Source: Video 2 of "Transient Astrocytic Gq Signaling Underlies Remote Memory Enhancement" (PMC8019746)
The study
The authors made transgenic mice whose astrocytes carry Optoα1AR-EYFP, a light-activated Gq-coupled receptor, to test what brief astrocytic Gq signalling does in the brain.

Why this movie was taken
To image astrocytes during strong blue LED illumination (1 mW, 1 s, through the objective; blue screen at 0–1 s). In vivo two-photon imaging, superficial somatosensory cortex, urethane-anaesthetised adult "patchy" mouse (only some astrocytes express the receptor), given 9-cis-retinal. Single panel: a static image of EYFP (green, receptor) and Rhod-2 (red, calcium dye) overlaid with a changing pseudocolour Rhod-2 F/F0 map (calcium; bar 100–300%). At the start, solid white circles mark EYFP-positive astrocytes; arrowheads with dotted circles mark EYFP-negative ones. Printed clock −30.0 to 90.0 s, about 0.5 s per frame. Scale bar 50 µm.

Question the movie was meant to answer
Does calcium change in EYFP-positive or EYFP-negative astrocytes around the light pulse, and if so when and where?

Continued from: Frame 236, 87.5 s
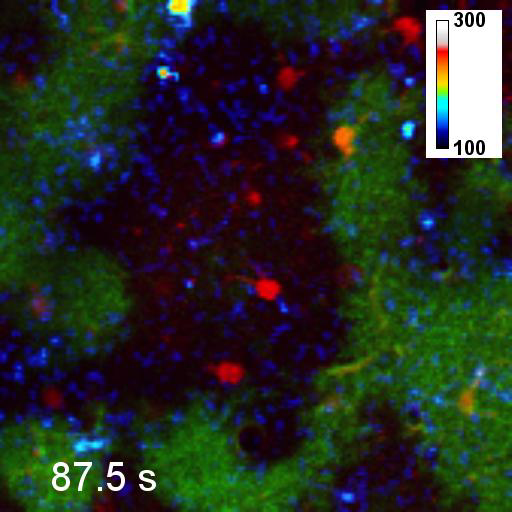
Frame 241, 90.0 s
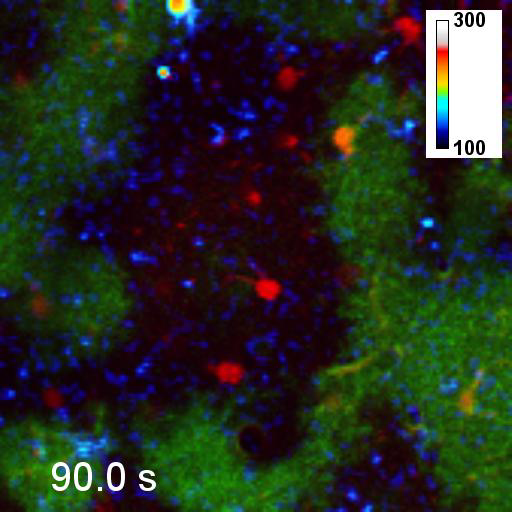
The astrocyte network stays essentially at rest for the last 2.5 s, with no second wave a minute and a half after the pulse. Core receptor-free somata show only static dye, and both territory types carry flickering, near-baseline flecks. The cells that were recruited have therefore reset as fully as most receptor-bearing ones, probably because IP3 has fallen and SERCA uptake and membrane extrusion have restored resting calcium.

Two exceptions persist. The upper-edge soma remains near 210%, so its calcium handling may differ from its neighbours', though it is cut by the image border and its ratio is less certain. The spot bordering the upper-left territory loses its weak side branch but keeps a compact core near 200% beside a small dye-filled structure, which more likely reflects a slight shift of that structure than calcium. The nearby receptor-bearing neuropil patch is now barely above background. Neither site is accompanied by any rise around it, so nothing here restarts intercellular spread.

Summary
In receptor-bearing astrocytes, blue light activates Optoα1AR. Gq then probably drives IP3 production and endoplasmic-reticulum calcium release. Both cell types are nearly quiet before the pulse, apart from brief local events. Foci appear in EYFP-positive neuropil by 2.5 s and fill most territories by 4.5–6.5 s, near 185–200% of baseline, with processes leading somata by about half a second. Receptor-free neighbours stay near baseline until about 7.5 s. Border cells then rise, and recruitment moves inward from about 10 to 25 s, at roughly 3 µm/s. It reaches the central soma, which holds near 260% from 27 to 33 s. Some receptor-free neuropil never visibly joins.

Directly activated neuropil begins to ease by 10 s and falls clearly from 11 to 25 s, while somata and thick branches clear later. The core receptor-free somata are at rest by about 44 s. The upper soma, marked EYFP-negative, recovers only at about 55 s, so recovery time does not divide cleanly by cell type. Two receptor-bearing somata take until about 82 s. By 90 s only an upper-edge soma and one small spot remain clearly raised; the spot is probably a displaced dye-filled structure. No second wave follows.

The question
Yes, calcium rises in both types, in sequence. EYFP-positive astrocytes respond from about 2.5 s, widely by 6.5 s, when receptor-free cells are still quiet. EYFP-negative astrocytes follow from about 7.5 s at the borders and reach the deep core by 16–27 s (frames at 10.0, 16.0, 25.5 and 30.5 s). The 44.5 and 90.0 s frames show recovery. In the companion movie with ten-fold weaker light, the three marked receptor-bearing somata still respond but the three marked receptor-free somata stay near baseline, so spread to marked receptor-free cells is seen only with the stronger pulse in these two recordings. The movie answers if, when and where clearly for this field and trial. It does not identify the intercellular signal. The delay argues against direct light or heating effects, but no opsin-free control is shown, detector recovery at 2.0 s could hide very early changes, and undetectably low receptor expression is possible.

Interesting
1. Receptor-free somata about 25 µm from the border still reach about 260%, crossing 150% some 12 s after their receptor-bearing neighbours, and peak neuropil levels in the recruited region do not fall with distance. Each cell probably releases its own stores. I am moderately confident of that, but not that cells relay the signal: in cultured astrocytes, non-regenerative ATP flow also reaches distant cells without decline, with waves of about 9–23 µm/s (PMC5640625), faster than here. Test with gap-junction blockers or connexin 30/43 deletion, P2Y1 antagonists with an extracellular ATP sensor, and IP3R2 deletion restricted to receptor-free cells.

2. Activation order differs: processes lead briefly under light, whereas the deep recruited cells appear soma-led, by 2 s or more. The signal's entry site may differ. I have low to moderate confidence, because the first lead is only about one frame and brighter somatic dye may aid detection. Test with membrane-targeted GCaMP, faster volumetric imaging and light restricted to processes or somata.

3. Neuropil below and right of the central soma stays near baseline, at most about 120%, despite active neighbours. It may have weak coupling, few purinergic receptors or a high threshold, or lack astrocytic processes in this plane. I am confident of the gap, not the cause. Test with repeated and graded pulses, volumetric imaging, and tracer filling or connexin staining afterward.

